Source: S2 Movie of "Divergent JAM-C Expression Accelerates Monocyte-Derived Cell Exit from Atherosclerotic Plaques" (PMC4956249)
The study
The authors alter or block JAM-C, a protein of endothelial cell junctions, and examine how monocytes move across endothelium, using human cells under flow and a mouse model of atherosclerosis.

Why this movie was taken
It illustrates the single-cell tracking method. Primary human monocytes are perfused for about 5 min, followed by wash buffer (0.05 Pa), over a monolayer of human umbilical vein endothelial cells (HUVEC) pre-treated for 4 h with TNF-alpha. Single field, phase contrast, 20× objective, no fluorescence. Phase appearance reports position: grey for a monocyte on the luminal (upper) surface, black for one in the abluminal compartment (beneath the endothelium). Overlaid coloured, numbered tracks each follow one selected monocyte; circles mark its position at 1-min intervals, with a black border for luminal and a red border for abluminal. Printed clock 1 to 30 min, one frame per minute. Scale is not given; the JAM-C condition of this field is not stated.

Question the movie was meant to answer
Where does each monocyte move over time, in which compartment, and how fast?

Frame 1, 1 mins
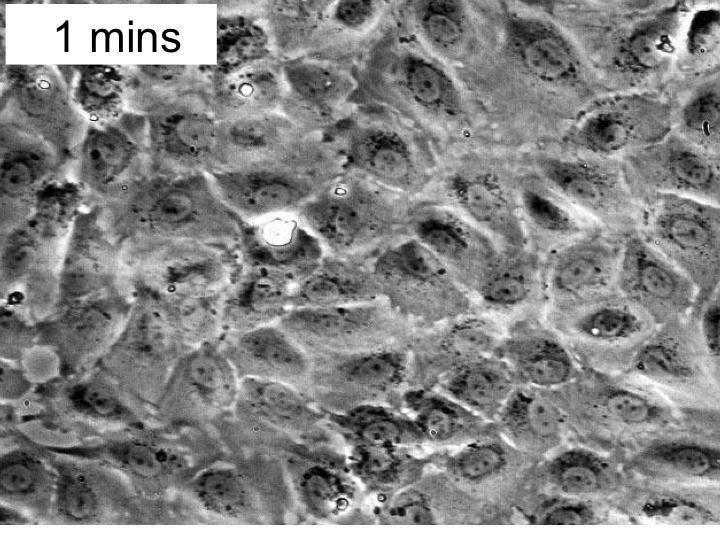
The endothelium forms a confluent, inflamed vessel lining that is ready to receive monocytes, but almost none have settled yet. The HUVEC lie edge to edge, each with an oval nucleus, visible nucleoli and dark perinuclear granules, probably vesicles and other organelles. Phase-bright margins mark many cell borders, and I see no large gaps, so TNF-alpha has not visibly broken the sheet.

From other work, four hours of TNF-alpha makes HUVEC display E-selectin, VCAM-1 and ICAM-1 and present chemokines. Monocytes are captured from flow, arrest through integrins, crawl over the surface and squeeze through, often at junctions, where JAM-C resides with PECAM-1 and VE-cadherin. JAM-C has been proposed to help keep emigrated leukocytes from returning to the lumen, so the experiment must follow movement in both directions. A monocyte should look grey above the endothelium and turn black once beneath it.

No tracks are drawn yet. One smooth, round, grey body near the left edge may be a monocyte just arriving on the luminal surface. The large, very bright body between endothelial cells is more likely a rounded or dying cell. The small dark dots are too small to be monocytes and cannot be counted as transmigrated cells. JAM-C itself is unlabelled here.

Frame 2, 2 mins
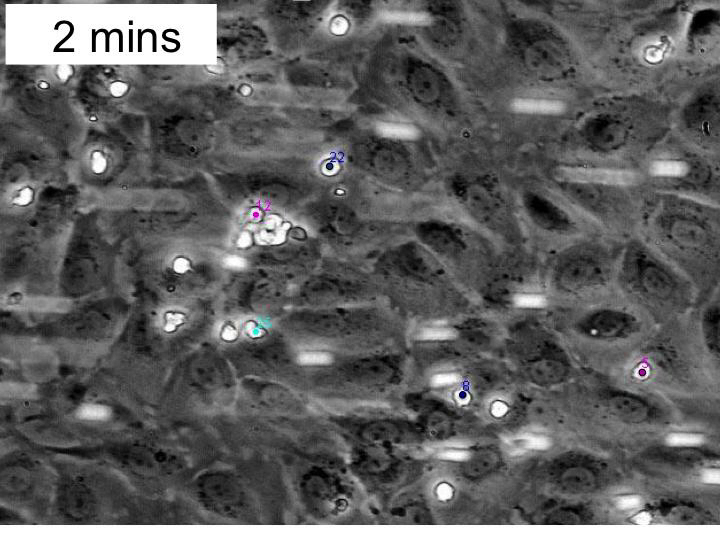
Monocytes have reached the endothelium, and the inflamed HUVEC are capturing them from flow. About twenty sharp, phase-bright cells now sit on the monolayer, while others smear into parallel streaks because they move during the exposure. The short, bright streaks are probably cells travelling slowly near the surface, perhaps rolling on selectins. The long, faint ones are probably faster cells higher in the stream.

The sharp cells have stopped or nearly stopped, probably through integrins binding VCAM-1 and ICAM-1. Most are still round, but a few look lobed or pointed, perhaps starting to polarize. Several gather around the bright rounded body, including cell 12, possibly because it disturbs flow or because monocytes bind each other.

The first five tracks begin, all with luminal markers, and no tracked cell has crossed. Newly arrested monocytes look bright rather than grey, so the smooth grey body noted earlier is doubtful as a monocyte. The darker HUVEC probably reflect rescaled contrast; their borders remain intact.

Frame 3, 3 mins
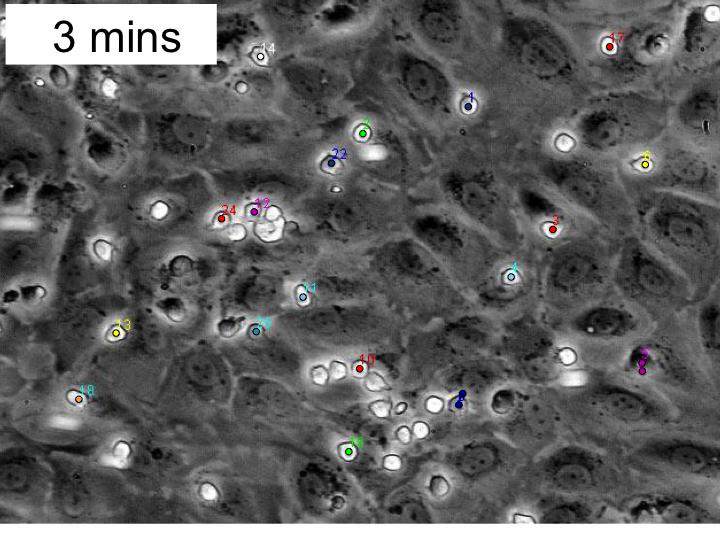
The endothelium is still capturing monocytes, while the first arrivals are changing from captured cells into adherent, probably crawling ones. Many new round, phase-bright cells have arrested, including a loose group around cells 8 and 10. That clustering may reflect locally high adhesion-molecule display or monocytes catching one another. Only a few streaks of moving cells remain.

Several monocytes that were bright a minute ago have become dark-bodied, including cell 5, the neighbour of cell 8 and some on the upstream or downstream sides of the cluster. They are probably spreading as integrins engage and actin reorganizes, which makes them thinner. Some may already be entering the endothelium, but halos remain around several and the tracked cells still carry luminal markers, so darkening alone does not prove crossing.

Cells 5 and 8 have moved about half a cell diameter, largely across the flow axis, which favours active crawling over drag. Cells 12 and 22 have barely moved, consistent with firm arrest.

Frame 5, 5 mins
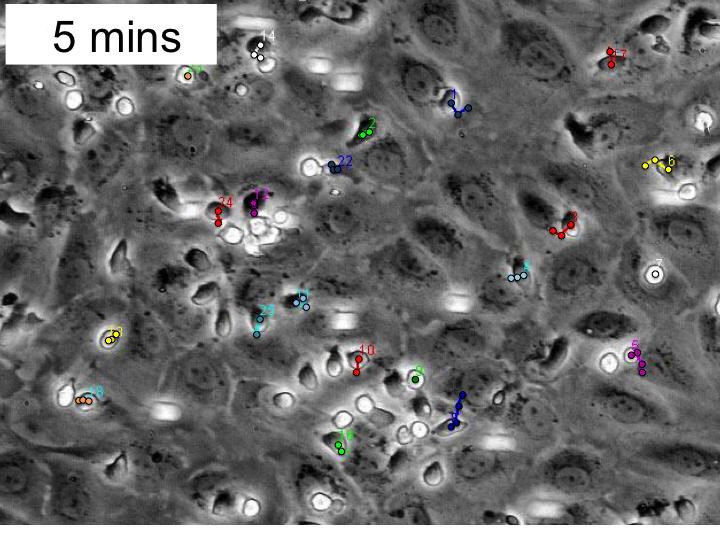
The inflamed endothelium is turning captured monocytes into spread, polarized, crawling cells. The change is fast: cell 2 was still round and bright a minute ago and is now dark and elongated, while cells 6 and 12 darkened a minute earlier. Integrin engagement and chemokine signalling probably drive the actin remodelling behind this flattening.

Tracked cells typically move less than one cell diameter per minute and head in different directions. Cells 3, 4 and 6 go one way along the flow axis, cells 1 and 13 go the other, and cells 5 and 8 move mainly across it in opposite senses. Such scatter favours self-propelled crawling over drag. Cell 12, which seemed fixed, has now shifted away from the clump.

Some very dark bodies, such as cells 2 and 12, may be starting to pass under the endothelium, but every tracked marker is still scored luminal. Capture continues too: cells 7 and 9 are round new arrivals, streaks of moving cells are numerous again, and a bright cell now sits against cell 22, perhaps caught by it.

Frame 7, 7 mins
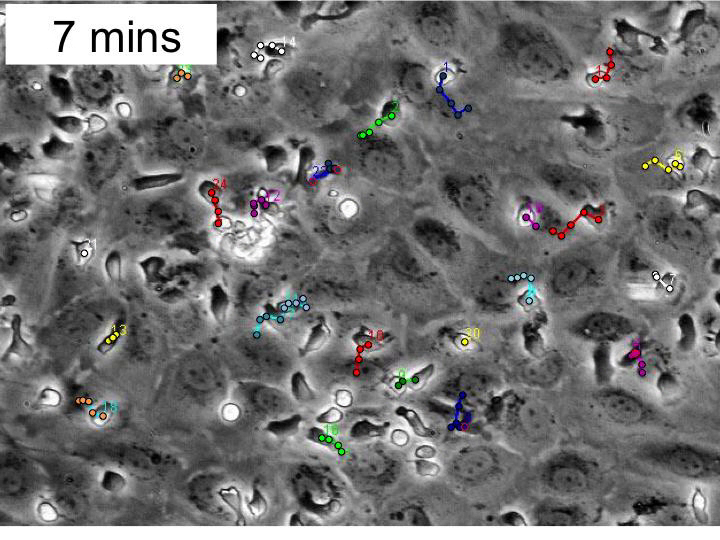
The first tracked monocytes have now crossed the endothelium. Cell 22 is scored abluminal at 6 min almost where it had been anchored, then moves beneath the HUVEC by 7 min; cells 5 and 8 gain their first abluminal markers at 7 min after lingering near one spot. Such pauses probably reflect a search for, or opening of, an exit site, likely a junction, though the route itself cannot be resolved.

Most tracked monocytes are still luminal. Cells 2 and 3 crawl about a cell length or more, while cell 4 turns sharply across the flow, showing active repolarization. Cell 4 also goes from dark to brighter, and cell 12 loses its dark appearance while remaining luminal, so my suggestion that cell 12 was starting to cross is weakened; darkening can reverse.

The bright neighbours of cells 22 and 5 become dark and elongated within two minutes, so some untracked cells may be crossing too. Streaks are fewer, consistent with wash-out, but cells 19, 20 and 21 join the tracking as luminal cells.

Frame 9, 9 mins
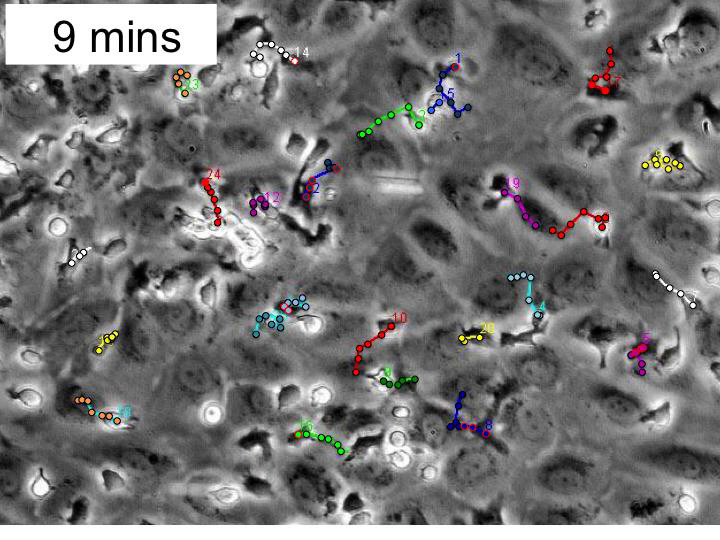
Transmigration is spreading through the adherent population. Cells 11 and 17 are scored abluminal at 8 min, and cells 1, 14, 16 and 24 by 9 min.

Cell 1 is round and bright at 8 min but loses most of that brightness by the time it is scored beneath, so passage can take a minute or so. Cells 16 and 24 were crawling before crossing, so a long stationary search is not required. Probably each monocyte crosses when it meets a permissive exit, but the junctions are not resolved.

Once below, cell 8 keeps crawling on a new heading and cell 22 moves more slowly, while cell 11 barely shifts. An untracked neighbour of cell 22 becomes black and branched, consistent with flattening under the HUVEC. Cells 7, 10 and 19 keep crawling on top. No tracked cell has visibly returned to the lumen.

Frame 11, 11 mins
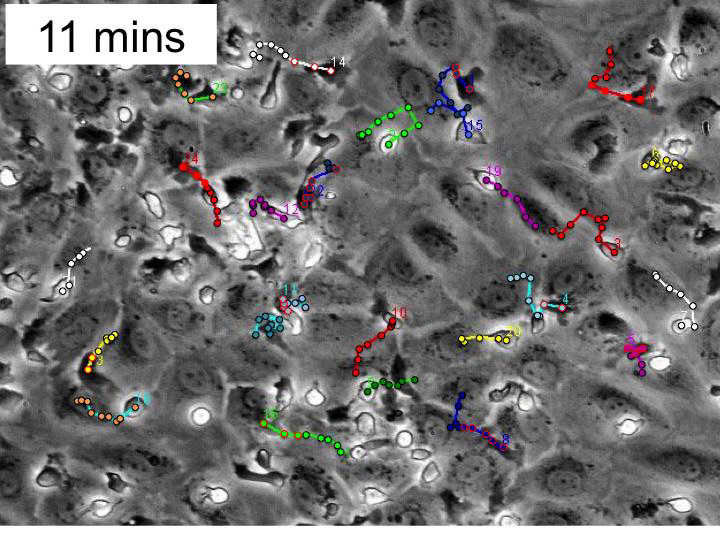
The monocytes that have crossed are now migrating beneath the endothelium, while more follow. Cells 4 and 13 are scored abluminal by 10 min. Cell 13 becomes black and drawn out, probably flattened between the HUVEC and their substrate, and cell 4 turns sharply as it crosses. Cell 20 is black at 9-10 min but brighter again by 11 min, with markers still reading luminal, so it probably spread, or began to enter and backed out.

Below the sheet, movement varies. Cells 14, 16 and 24 roughly keep the headings they had on top, so their polarity probably survives passage, whereas cell 1 turns back after crossing. Cell 17 advances about a body length and then slows, and its black body supports the earlier crossing call. Cells 5, 11 and 22 barely progress, perhaps confined or weakly polarized.

Cells 2, 3, 7, 15 and 19 still crawl luminally; cell 2 doubles back, consistent with searching. Cell 23 darkens and elongates with luminal markers, so dark shape and scored compartment can still disagree. No tracked cell clearly returns to the lumen.

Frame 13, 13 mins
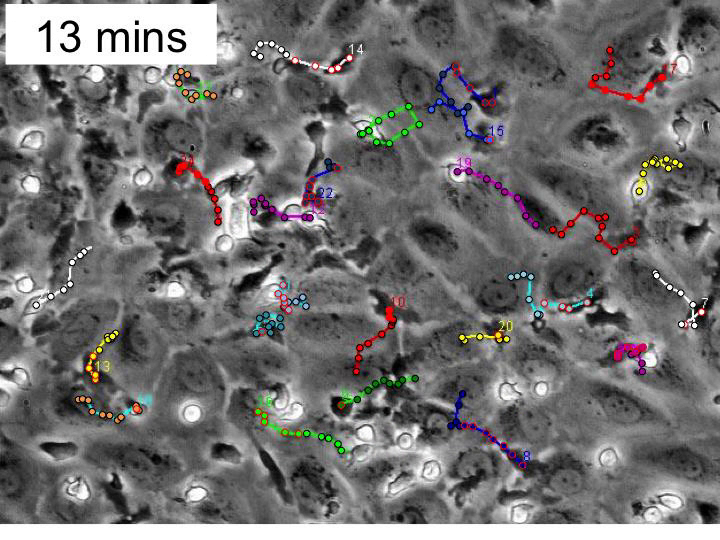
Luminal monocytes are finding exits in a burst, so the abluminal population grows quickly with little sign of further capture. Cells 7 and 10 are scored beneath the HUVEC by 12-13 min, and cells 9, 15, 18, 20 and 25 all switch at 13 min. Cell 3, round and bright at 12 min, is black at 13 min and probably crossing too. These cells lie far apart, so the burst probably reflects a population of similar age since arrest rather than one opening in the sheet. Cell 10's body spreads black and irregular, while cell 20 crosses after its earlier, reversible darkening.

Beneath the sheet, cells 4, 8 and 17 keep migrating, with cell 17 turning. Cells 13, 16 and 24 slow, perhaps because matrix adhesion or tight confinement limits them; a loss of polarity is another possibility.

On top, cell 2 loops back almost to its starting point, a search that has not yet led to an exit. Cell 6 leaves its long-held spot while round and bright, and cell 19 also rounds up as it travels, so adherent monocytes can reduce their spreading without detaching. No tracked cell clearly returns to the lumen.

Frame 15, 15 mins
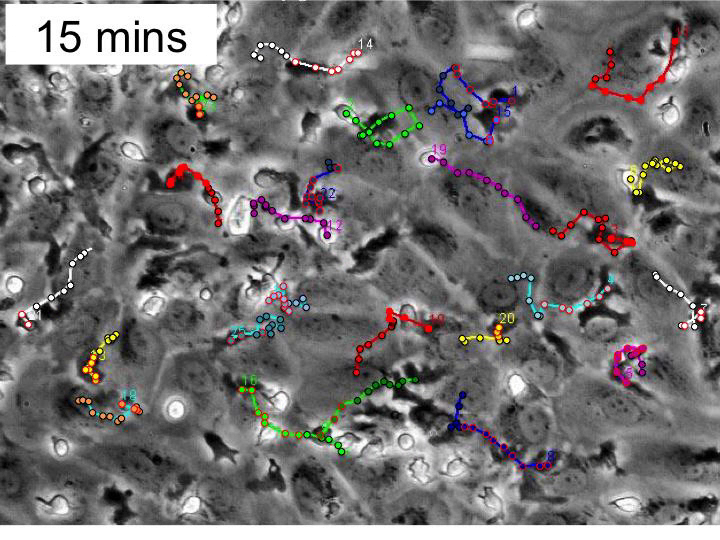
Most of the tracked monocytes now work beneath the endothelium: 21 of 25 are scored abluminal. Cell 3 is clearly scored beneath by 14 min, when cells 21 and 23 also cross. Cell 23 had looked dark while luminal minutes ago, and only now becomes a compact black body just off its old track; its earlier darkening was therefore probably spreading on top.

Crossing does not fix a monocyte's direction. Cell 3 doubles back along its own path while scored beneath, cell 15 turns back too, and cell 8 bends. This is reversal of heading within the abluminal space, not return to the lumen. Cell 17 speeds up, and cell 10 sets off after lingering, so slowing there can be a pause rather than lasting arrest. Cells 14, 20 and 22 advance little, perhaps held by adhesion or confinement.

Cells 2, 6, 12 and 19 remain luminal; 19 keeps a steady course while still round and bright, so crawling alone does not guarantee prompt exit.

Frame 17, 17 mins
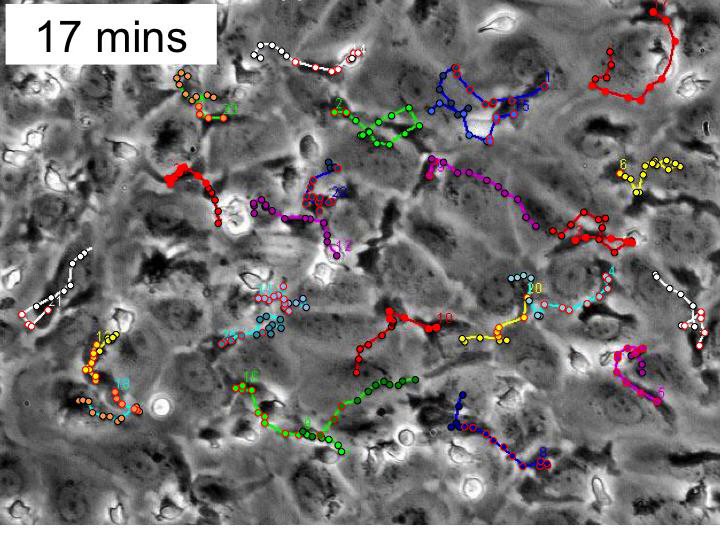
The last luminal searchers are finding exits while the first monocytes come back up. Cells 2 and 19, round and bright at 15 min, become dark and are scored abluminal at 16 min, and cell 6 follows at 17 min as its bright halo disappears. The visible switch therefore takes about a minute or less, after a luminal phase that lasted many minutes. Finding or opening an exit is probably the slow step, rather than passage itself. Cell 12 still appears luminal, and untracked bright monocytes also remain on top.

Traffic now also runs in reverse. Cell 9, black and abluminal at 13-15 min, loses its black look and carries luminal markers at 16 and 17 min, and cell 14's newest marker turns luminal at 17 min beside a bright area. The endothelium is therefore already a two-way barrier, although a monocyte caught partly through a junction could be scored either way.

Below the HUVEC, cells 5 and 20 have set off after lingering, which favours reversible pausing over permanent trapping. Cell 21 doubles back, cell 1 continues away, and cell 17 nears the field edge, while cell 8 halts after its long run. Cell 23 stretches thin dark extensions as it moves, consistent with squeezing beneath the sheet.

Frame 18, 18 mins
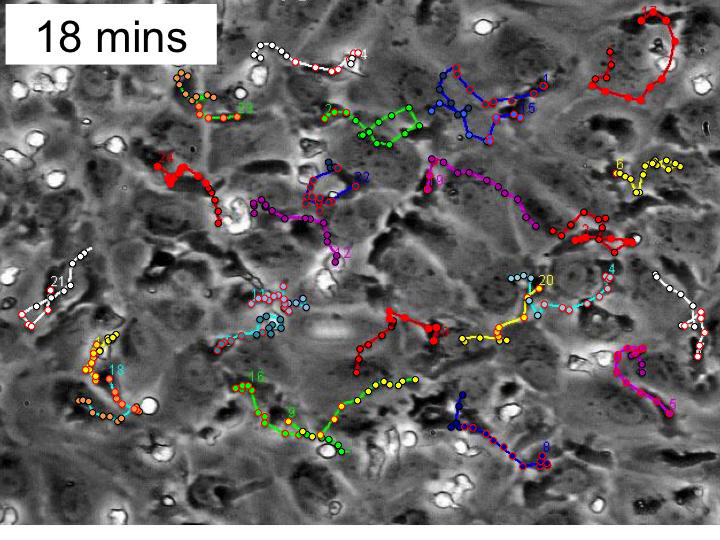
Cell 9 goes back under the endothelium, showing that passage can reverse twice in a few minutes: its markers, luminal at 16 and 17 min, are abluminal again at 18 min as its body turns black. A brief exit and re-entry fits, perhaps through a junction that stayed permissive, although a monocyte partly spanning the junction could also be scored either way. Cell 14, by contrast, stays luminal and bright. A bright body also appears at cell 13's position, where a black one lay a minute ago, so cell 13 is probably emerging too. Whether JAM-C influences this cannot be judged from one field.

Near cell 11, a bright, untracked monocyte gives way to a thin tail joined to a long black body, consistent with its front squeezing under the HUVEC while its rear follows.

Below the sheet, cell 22 finally leaves its long-held spot and cell 24 also moves off, again favouring pausing over permanent trapping, while cell 17 doubles back. Cell 12 still crawls luminally. Untracked luminal monocytes look rounder and brighter, partly perhaps from focus, and one streak shows a cell still moving with the flow.

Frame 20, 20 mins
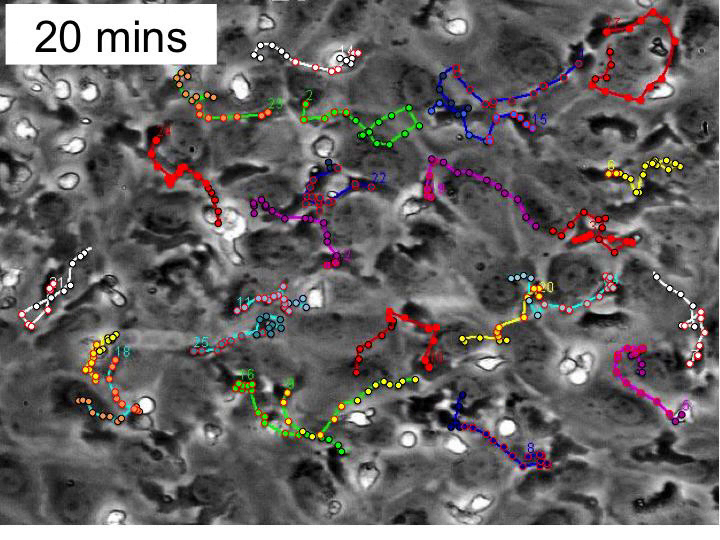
Three tracked monocytes are now back in the lumen and staying there, while cell 12, the last luminal searcher, is finally scored abluminal from 19 min. Cell 13 carries luminal markers by 19 min beside its bright body, and cell 5 switches at 19 min as a bright body appears at the end of its track; cell 14 stays bright at its own return site. The agreement between scoring and phase contrast makes true reverse passage likely, perhaps through a junction that reopened. Cells 5, 13 and 14 had each spent about eight to twelve minutes beneath the sheet, so return follows a real abluminal stay rather than a failed entry. One field cannot show whether JAM-C matters here.

The untracked monocyte with the thin tail loses its black portion and becomes a pale, then bright, elongated cell against the large bright body. My reading that it was completing entry is weakened; it may have backed out.

Below the sheet, cells 1, 9, 18 and 23 keep moving and cell 10 turns sharply. Cells 17 and 24 curve around HUVEC nuclei, possibly because space beneath them is tight.

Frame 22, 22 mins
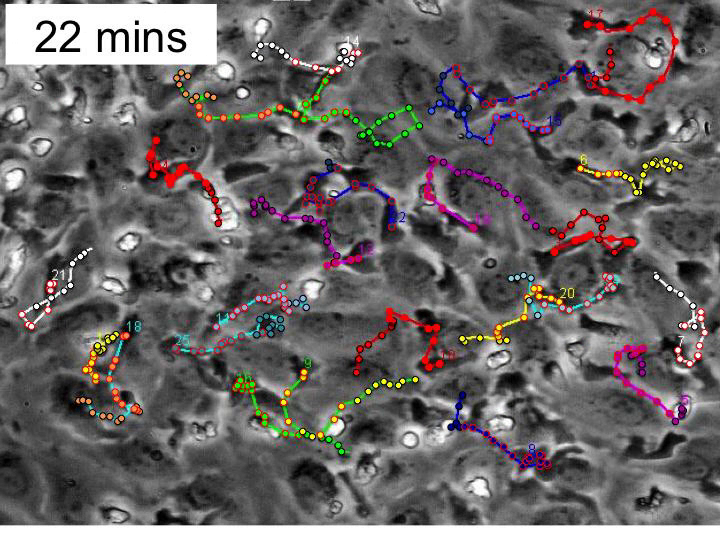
The monocytes beneath the endothelium keep patrolling and reorienting, with no clear new compartment switch among the tracked cells. Cell 22, stalled for many minutes, now follows the edge of a HUVEC nucleus and turns sharply around it, strengthening the idea that nuclei are obstacles that steer movement in this thin space. Cell 19 also leaves its pause and speeds up on a new heading, while cell 12, which crossed last, crawls off without delay.

Cell 24 reverses along its recent path, and cell 3 continues back along its own. Cell 23 reaches the place cell 2 has just left, perhaps because both use the same easy route. Cells 8, 16 and 21 barely move, so motile and paused states coexist.

Cells 5, 13 and 14 linger at their return sites, with no clear re-entry. Near cell 24, an untracked dark body gives way to a bright, irregular one, possibly another monocyte emerging, though a passing luminal cell could explain it. The elongated cell against the large bright body has gone from that position, perhaps having rounded up or detached.

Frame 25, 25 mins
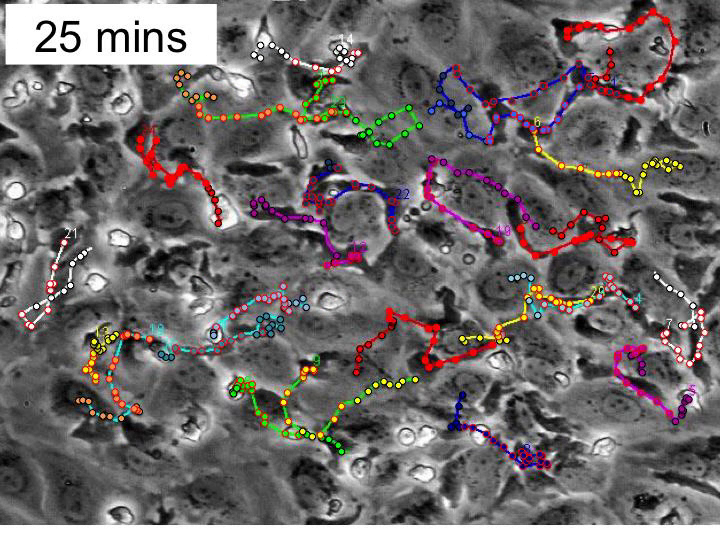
Reverse passage is now spreading: cells 11, 16 and 25 all return to the lumen at 23 min. Cell 25's dark form gives way to a rounded, bright body as its marker turns luminal. Cell 16 becomes bright at the spot where it had long paused. Cell 11's marker turns luminal at 23 min and its body is round and bright by 24 min. Cell 16 came up after a long pause, but cells 11 and 25 had been creeping steadily along the same direction, and paused cells 20 and 22 resumed abluminal migration instead. Pausing is therefore not needed for return; meeting a passable junction probably matters more. JAM-C's contribution remains untestable in this field.

Other monocytes keep migrating beneath the HUVEC. Cells 6, 10 and 15 cover about a body length or more per minute at times, and cell 21 leaves its pause before slowing again. Cell 23 follows part of cell 2's earlier route, while cell 20 follows cell 4's, supporting shared paths of low resistance. Cells 5, 13 and 14 stay luminal; cell 8 remains confined.

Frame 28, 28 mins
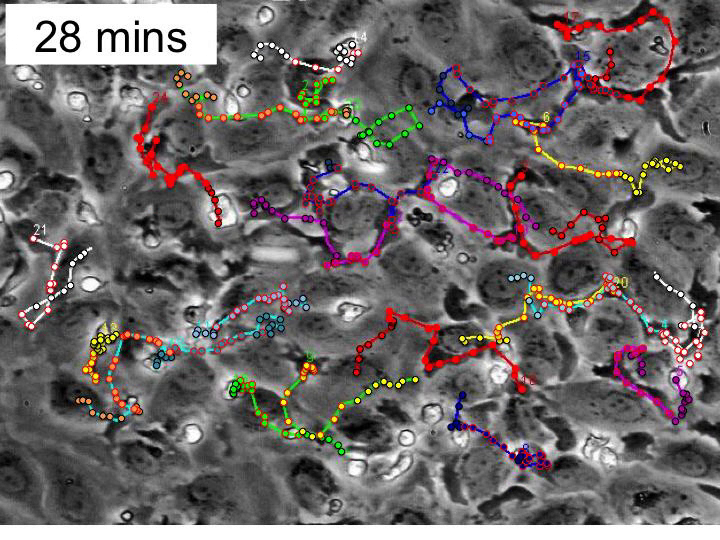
Two more monocytes have come back up while the rest keep patrolling. Cells 8 and 23 both carry luminal markers from 26 min, each beside a new bright body. Cell 8 had been confined near one spot for about ten minutes, whereas cell 23 had been travelling, so both paused and moving cells can emerge.

Below the sheet, cell 12 follows the margin of a HUVEC nucleus to the place cell 22 has just left, while cell 22 moves off and joins cell 19's old path. Their tracks now nearly enclose that nucleus, strengthening the idea that nuclei deflect cells into shared low-resistance corridors. Cell 21 lingers until 27 min, then jumps about a body length on a new heading; cell 6 doubles back, cell 10 covers about two body diameters between 25 and 26 min, and cell 20 barely moves.

Cells 5, 11, 13, 14, 16 and 25 remain luminal. Cell 5 shifts by about a body length at 28 min and cell 11 only slightly, so emergence is not followed by immediate detachment; returned cells can crawl again.

Two short streaks at 28 min show cells moving with the flow; whether they detached here or came from upstream is unclear.

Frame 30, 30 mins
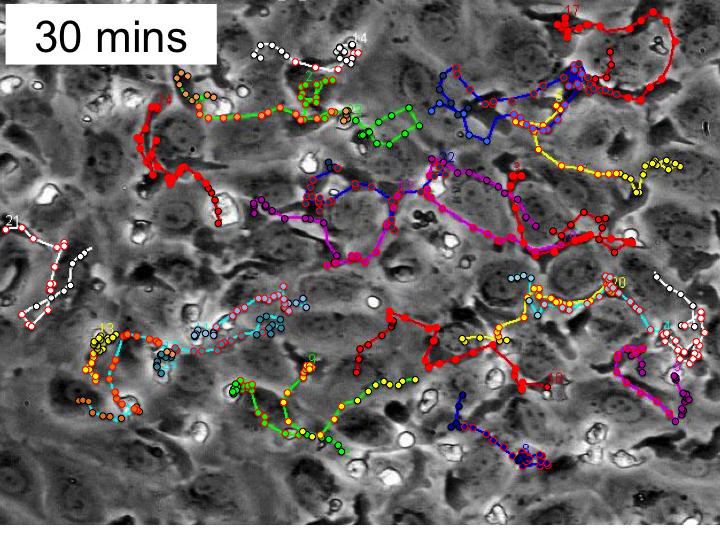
The inflamed endothelium ends the movie as a two-way barrier, with monocytes still migrating beneath it while others return to the lumen. Cell 10 is the latest to come back up: it lingers abluminally at 29 min, and by 30 min its newest marker is luminal, about a body length away and beside a small bright body. Cell 18's last marker also looks luminal, but its body cannot be separated from returned cell 25 next to it. Cells 8, 11, 13, 14, 16 and 23 stay close to where they emerged and cell 5 only creeps, so emerged cells remain attached.

Below the HUVEC, cell 21 runs on to the field edge and cell 6 turns into cell 15's corridor. Cell 19 speeds along cell 3's path and cell 12 takes up cell 22's, adding support for shared low-resistance routes between nuclei. Cells 17 and 20 hardly move.

Near cell 21's track, an untracked bright monocyte dims and loses its rounded form within two minutes, probably spreading or entering. Scoring and phase contrast together support reversibility here, but without a known condition or comparison field they cannot show JAM-C's role.

